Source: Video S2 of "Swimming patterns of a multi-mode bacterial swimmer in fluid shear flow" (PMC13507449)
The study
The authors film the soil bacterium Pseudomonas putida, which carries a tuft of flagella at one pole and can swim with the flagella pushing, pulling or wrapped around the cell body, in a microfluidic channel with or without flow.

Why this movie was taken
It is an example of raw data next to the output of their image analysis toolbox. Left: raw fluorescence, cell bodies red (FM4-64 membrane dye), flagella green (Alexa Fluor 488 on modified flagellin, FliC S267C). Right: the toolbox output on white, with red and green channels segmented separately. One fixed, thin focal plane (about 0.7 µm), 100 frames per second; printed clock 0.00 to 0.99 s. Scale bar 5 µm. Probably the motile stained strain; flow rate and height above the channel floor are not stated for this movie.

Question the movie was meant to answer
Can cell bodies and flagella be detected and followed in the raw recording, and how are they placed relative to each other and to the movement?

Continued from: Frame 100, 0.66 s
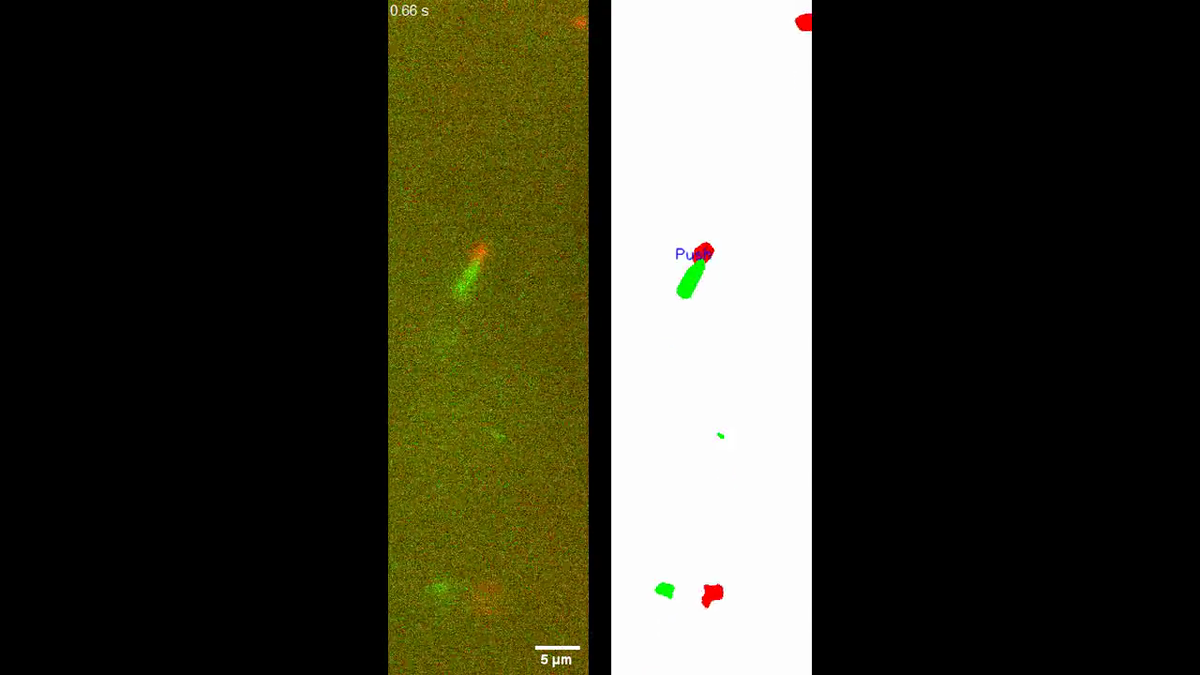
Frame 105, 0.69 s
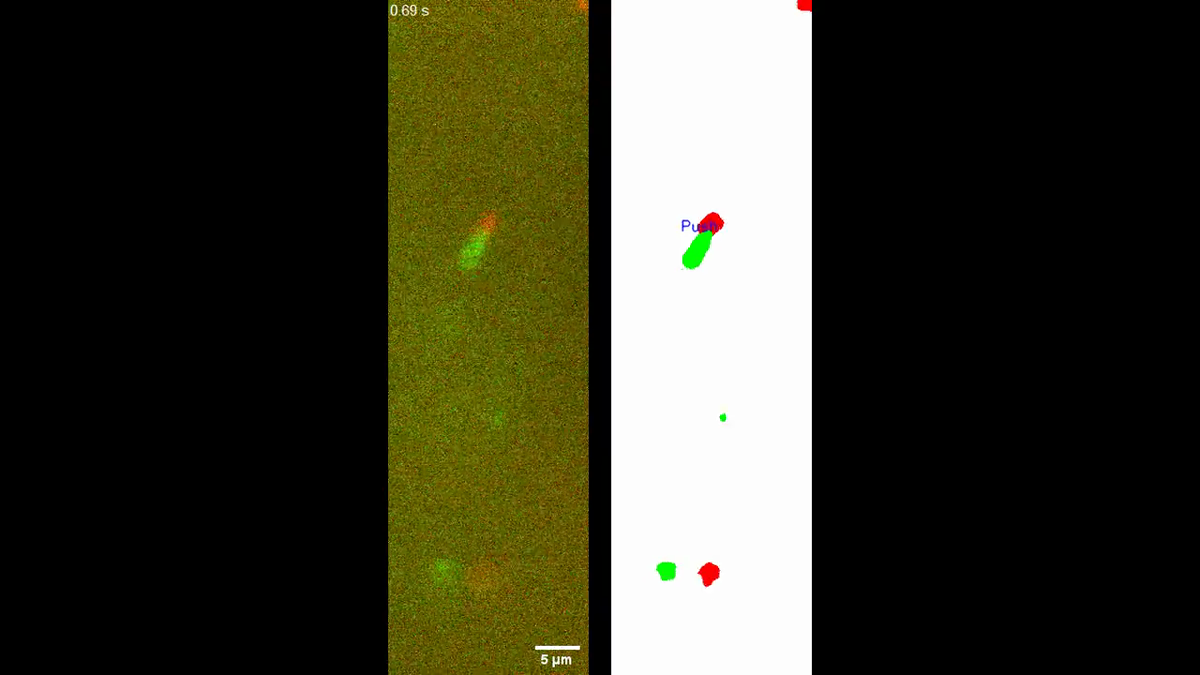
The cell with visible flagella keeps swimming downstream as a pusher, and its motion now matches its posture more closely. Over 0.03 s its FM4-64 body advances about 3.3 µm (roughly 110 µm/s) and drifts almost 1 µm sideways, while the FliC-marked tuft follows at the same speed, trailing about 30° off the flow axis. The neighbours travel at only about 65–75 µm/s with little sideways drift. Subtracting their motion leaves roughly 50 µm/s, directed within measurement error along the cell's own axis, body first. Propulsion by the tuft would probably do this; a faster flow layer alone would not.

The tuft's outline changes from straight to lobed or bent and back within 10–20 ms, which could reflect filament rotation, but no helix is resolved. The faint FliC patch falls farther behind, again favouring a separate source. The upstream FliC and FM4-64 signals still travel together, 4–5 µm apart, without a visible link.

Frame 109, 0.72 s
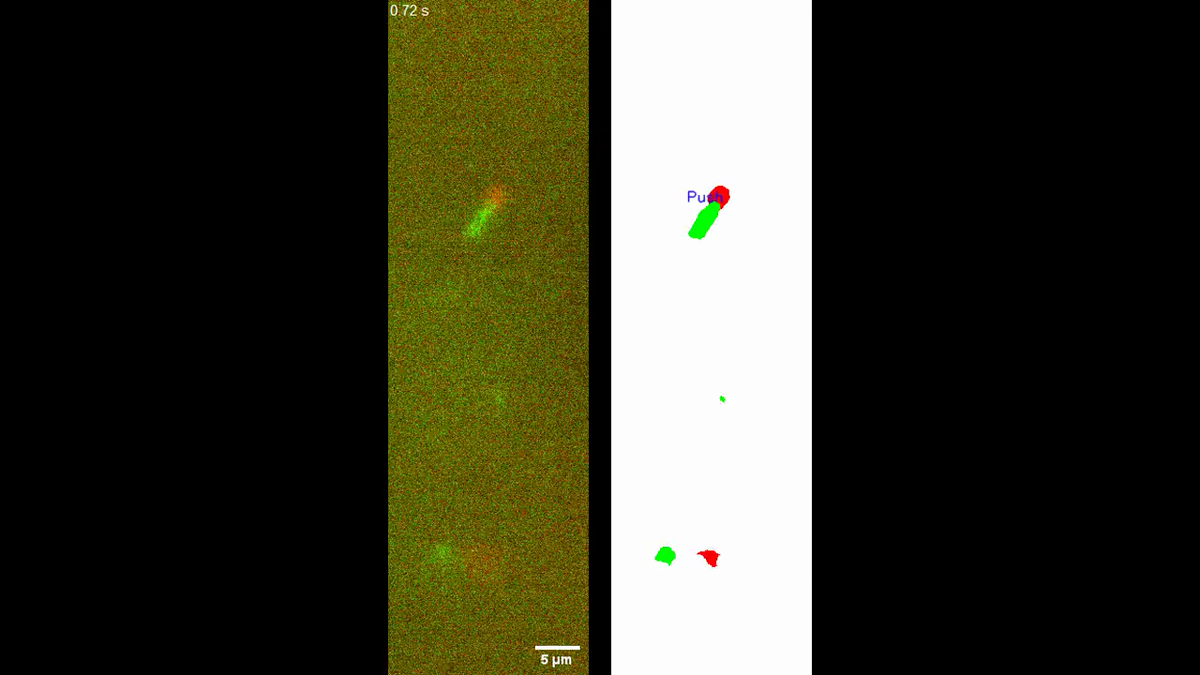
The cell with visible flagella holds its pushing arrangement and keeps swimming downstream, at about 100 µm/s forward and 30 µm/s sideways toward its body end. Its neighbours drift at only about 60–70 µm/s with almost no sideways motion. Subtracting that again leaves roughly 45–50 µm/s, directed about 35–40° off the flow axis, close to the cell's own lean of roughly 30°. This agreement, now repeated, is what steady thrust from a tuft behind the body would give.

The FliC-marked tuft stays a compact streak, narrower than before. Its lean varies by only a few degrees back and forth, so no net turning is visible in the focal plane. The FM4-64 body appears short, about 2 µm, and is slightly dimmer, so it probably tilts partly out of the plane; shear-driven turning of that kind would be hard to see here.

The edge body leaves downstream after 0.70 s. The upstream FliC and FM4-64 signals still move together, unlinked.

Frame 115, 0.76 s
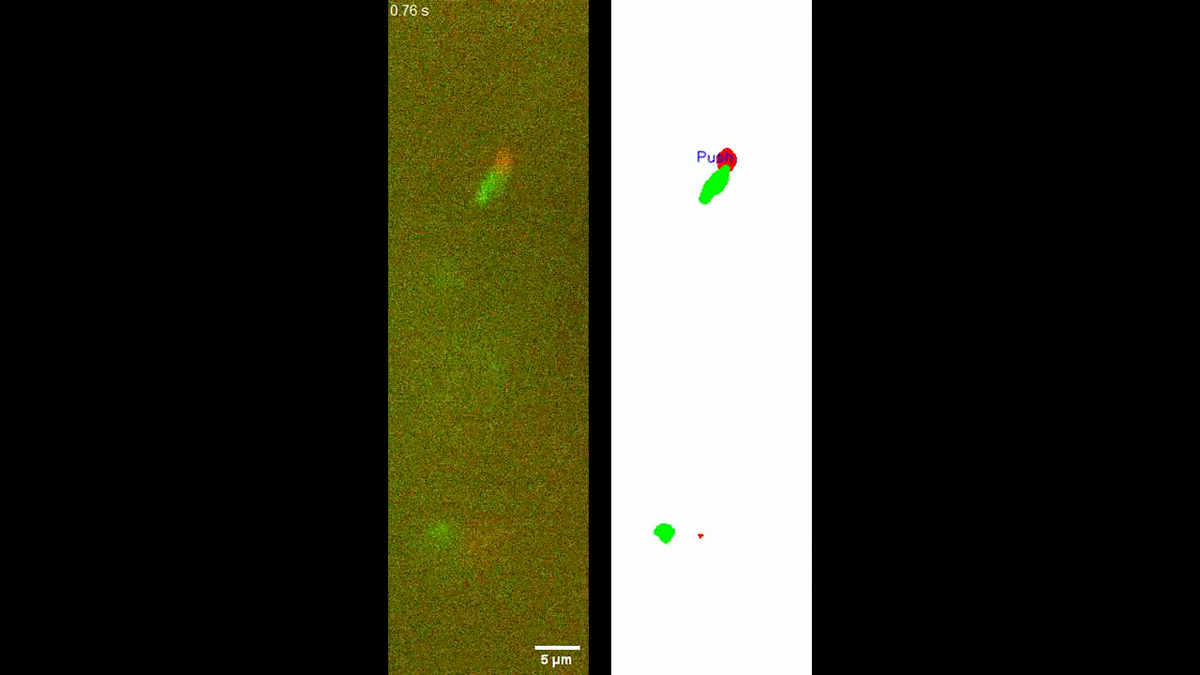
The cell with visible flagella keeps swimming downstream as a pusher, so the tuft has now trailed the body for about 0.2 s since the separation. The FM4-64 body advances about 4 µm in 0.04 s (roughly 100 µm/s), and body and tuft drift sideways by 0.8–1.2 µm, toward the body end as before. The neighbours do not share one speed: about 65 µm/s for the upstream pair and about 75 for the small FliC signal and the faint patch, each of which has held nearly steady. They probably sit at different heights in the shear or swim themselves, so the forward part of my swimming estimate is uncertain by about 10 µm/s; the sideways drift is firmer evidence of thrust, because no neighbour shows it.

The tuft's lean stays near 30–35°, without net turning. The body's outline varies between frames, which could be wobble from counter-rotation or just a weak signal. The upstream FM4-64 signal stays blurred and out of focus but still travels beside its FliC neighbour, so its shrinking detection does not mean a lost body.

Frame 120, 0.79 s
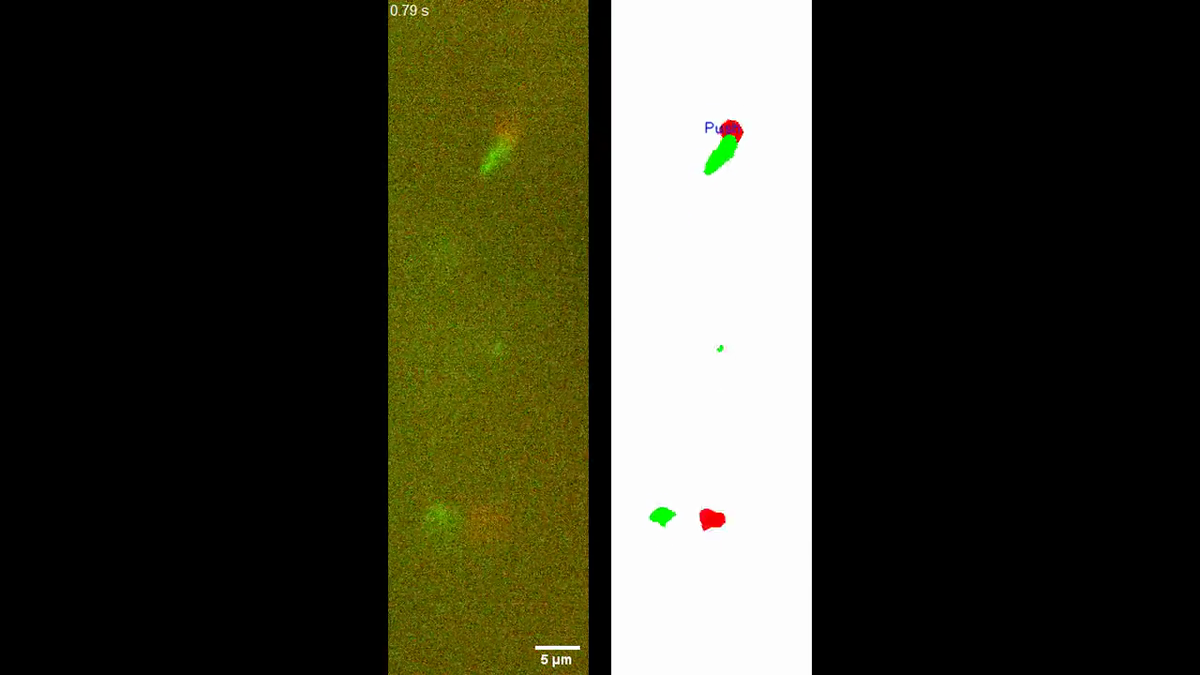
The pushing cell probably pitches its body end out of the thin focal plane while its tuft stays within it. The FM4-64 signal spreads and dims from 0.77 s, whereas the FliC-marked filaments remain a sharp, compact streak about 4.5 µm long directly behind it. A loss of focus in the whole cell would have blurred both. Shear can turn a swimmer this way, and so can its own swimming direction or wobble; one plane cannot tell which, or whether the body points up or down.

Propulsion seems unchanged: body and tuft advance about 3.3 µm in 0.03 s (roughly 110 µm/s) and still drift 0.5–0.6 µm sideways, body end first. The tuft's lean varies without net turning. The upstream pair moves at about 65 µm/s, and the small FliC signal and the faint patch at 70–75. The upstream FM4-64 signal, detected more fully again, remains diffuse and unlinked to FliC.

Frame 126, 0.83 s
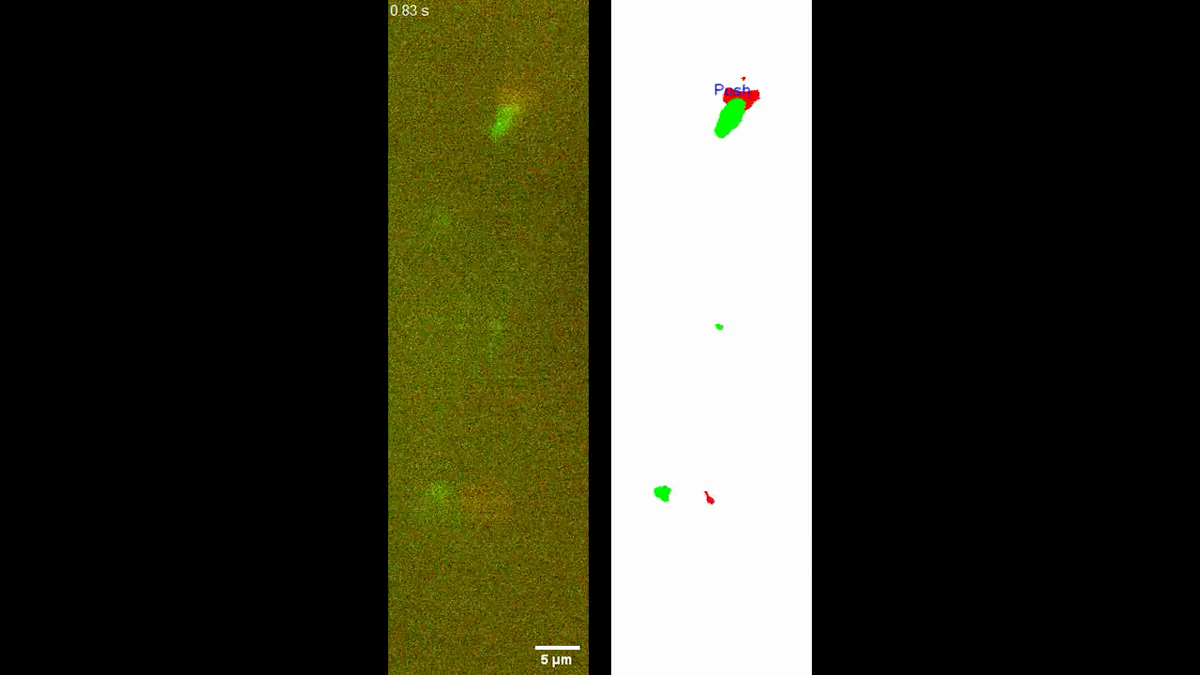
The pushing cell keeps its tuft in the thin focal plane while its body end drifts further out of it. The FM4-64 signal widens and dims again, to about 4 µm across, and its detection is fragmented by 0.83 s. The FliC streak stays about 4.5 µm long and narrow; it broadens in a single frame at 0.82 s and has mostly recovered by 0.83 s. Filament rotation or wobble could widen the tuft for one frame, so this is not yet evidence that the tuft is following the body out of plane.

Thrust appears steady: the tuft advances about 4 µm in 0.04 s (roughly 100 µm/s) and drifts about 1 µm sideways, body end first. Its lean fluctuates around 30–40° without net turning.

The upstream FliC and FM4-64 signals travel together at about 65 µm/s, still about 5 µm apart and unlinked. The membrane signal remains faintly present even when its detection vanishes at 0.82 s, so the fuller detection at 0.79 s was probably threshold flicker rather than a body returning toward focus.

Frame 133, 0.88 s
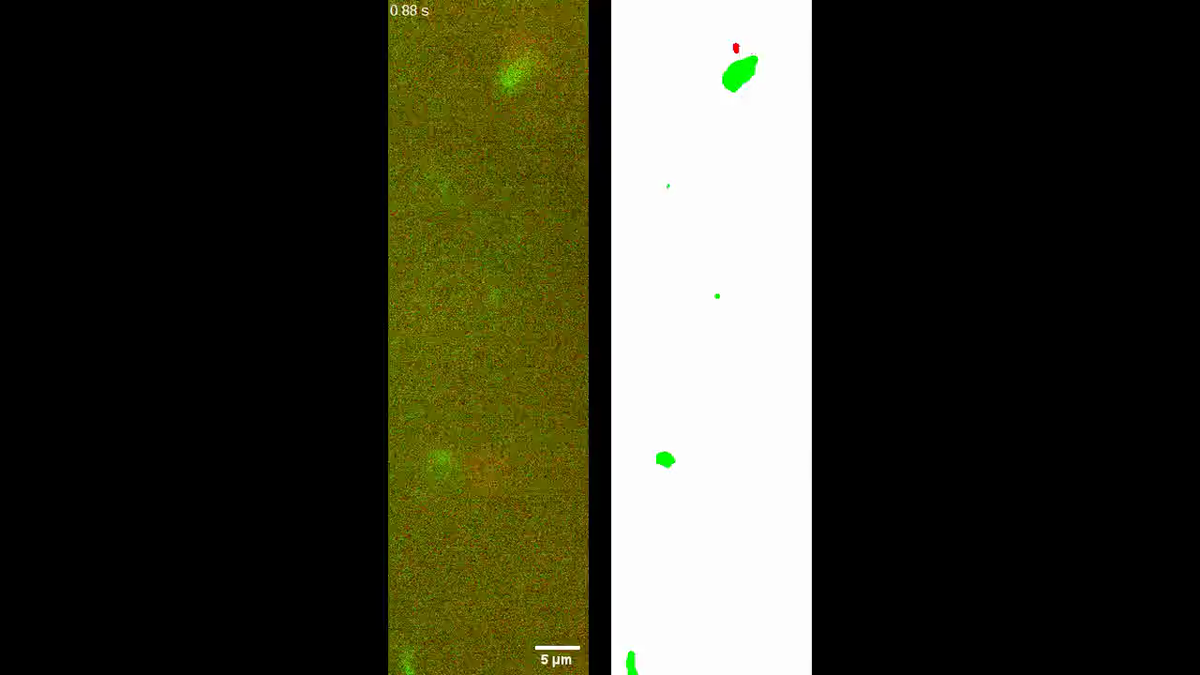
The pushing cell probably continues to leave the thin focal plane body end first, with its tuft now beginning to follow. The FliC streak is still compact at 0.84–0.86 s, then becomes softer and broader by 0.88 s. The FM4-64 signal stays diffuse ahead of it, about 5 µm wide, and its detection shrinks to specks from 0.87 s. The toolbox drops the "Push" label from 0.85 s while the body still visibly leads the tuft, so this is a lost classification, not evidence of a mode change.

Thrust appears steady: the tuft advances about 5 µm in 0.05 s (roughly 100–105 µm/s), drifting about 1 µm sideways, while the other FliC signals make about 70–75 µm/s. Its steeper lean at 0.88 s may be defocus rather than turning.

Another FliC signal enters upstream from 0.86 s, elongated nearly along the flow. No body precedes it, so any body may lie behind it, alongside it or out of plane; its mode is unknown.

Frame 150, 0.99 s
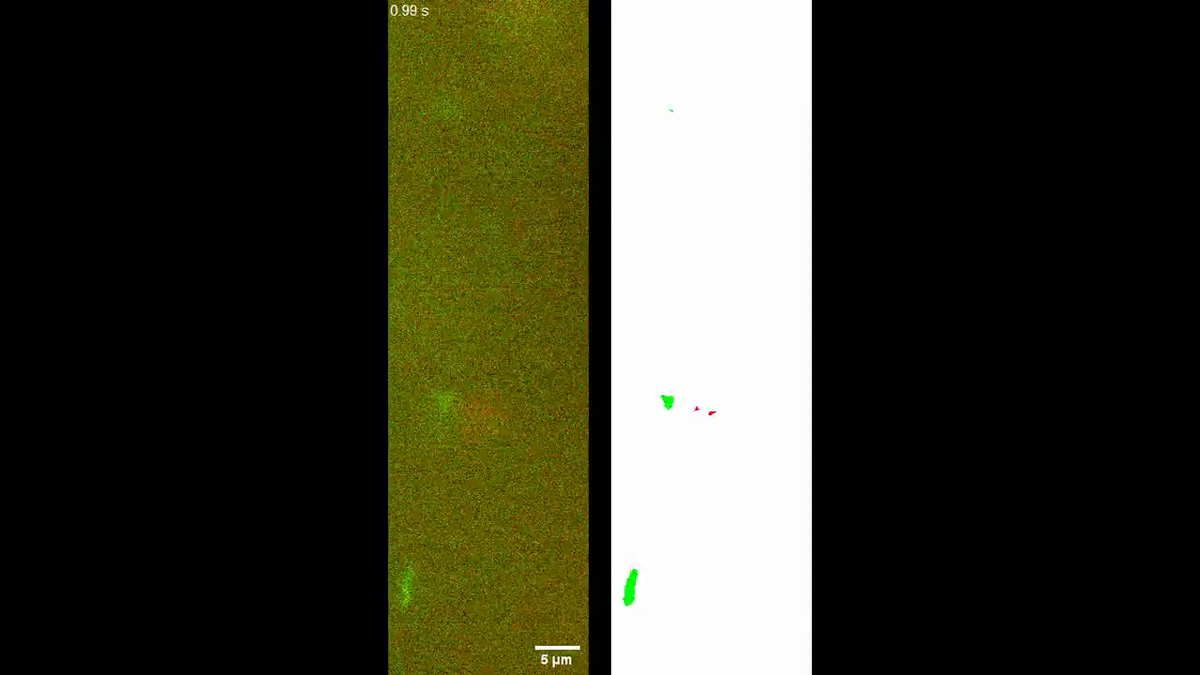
The pushing cell leaves downstream with its tuft still trailing. FliC-marked filaments blur into a broad patch by 0.93 s and reach the edge at 0.95 s; FM4-64 is last detected as a speck at 0.91 s, although a dim haze of both markers lingers at the edge to 0.99 s, probably the cell's own out-of-focus light. This fits a cell tilted out of the focal plane, body first. The tuft makes about 95 µm/s with continued slight sideways drift to about 0.91 s, so thrust probably persisted. Its steep lean relaxes again by 0.91–0.93 s, favouring defocus over turning.

The newly entered tuft comes into better focus as a streak about 4 µm long, moving at about 80–85 µm/s. Its lean changes gradually by some 15–20°, crossing the flow axis. Shear turning, active steering or wobble could do this. No body appears with it, so its mode stays unknown.

The upstream FliC and FM4-64 signals still travel together, at about 60 µm/s, 4–5 µm apart. Shared motion makes one cell plausible, but equal transport of two cells would look the same. The recording thus follows both markers, but assigns modes only where body and tuft share the thin plane.

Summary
*Pseudomonas putida* swims with rotating flagella anchored at one pole, and the tuft's position around the body sets the swimming mode. Here a stream probably carries all cells the same way, mostly at 60–80 µm/s, so each cell's own swimming shows only as a departure from its neighbours.

One cell shows both markers well. It comes into focus over the first 0.1 s, and to about 0.53 s its FliC-marked filaments overlap its body, probably wrapped, while it lags at about 55 µm/s. Between 0.53 and 0.58 s the body moves ahead at about 110 µm/s while the tuft keeps its old pace, so the two separate. The body then leads a trailing tuft about 5 µm long, and both overtake the neighbours at 100–110 µm/s, drifting sideways roughly along the cell's own axis, probably as a pusher. From 0.77 s the body, then from about 0.88 s the tuft, defocus as the cell probably tilts out of the thin plane; the tuft reaches the edge at about 0.95 s. Other cells show only body or only flagella, an unlinked pair of signals, or blurs too far out of plane to detect.

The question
The movie answers it partly. Bodies and flagella can both be detected and followed in the raw recording, and for one cell their relative placement is clear: overlapping at 0.30 s, body ahead of tuft at 0.62 and 0.76 s. Placement relative to movement is less certain, because flow dominates the displacement and its local speed is not given; the overtaking and axial drift after 0.57 s make pushing likely. Layout alone does not set the label: in the companion recording, one cell keeps its body downstream of its tuft but is relabelled from push to pull as it slows from about 97 to 71 µm/s. Detection fails when a part leaves focus: at 0.76 and 0.99 s the membrane signal beside the upstream tuft shrinks to specks while still faintly present in the raw image. The "Push" label ends at 0.85 s although the arrangement persists. Most cells therefore receive no mode.

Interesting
1. The change from lagging to overtaking coincides with tuft and body separating. This could be a motor reversal that unwraps the tuft, as described for *P. putida* without flow [PMC5711944], and reverses swimming relative to the fluid. I am fairly confident: the body's outline is about 2.4 µm long both before and after, which argues against an end-on cell turning into view, and the lag stayed near 55 µm/s while the cell came into focus. A move into faster flow could still add to the speed. Tracer beads for local flow, plus two-plane imaging, would test it.

2. The pusher crosses the stream at roughly 25 µm/s, whereas the wrapped cell drifted steadily the other way at about 4 µm/s (about 2 µm from 0.00 to 0.53 s), with neighbours drifting at 1 µm/s or less. Both the forward and the sideways departures from the neighbours thus change sign at the switch, as a reversal would give. Mode switching could change how cells spread across a flow, but one cell proves no trend. Many tracked switches at several shear rates would test it.

3. The upstream FliC and FM4-64 signals travel together, 4–5 µm apart, from about 0.52 to 0.99 s, side by side across the flow. They could be one cell whose connecting part is out of plane, or two cells carried alike. I cannot decide. Volumetric imaging, or tracking until they diverge, would.

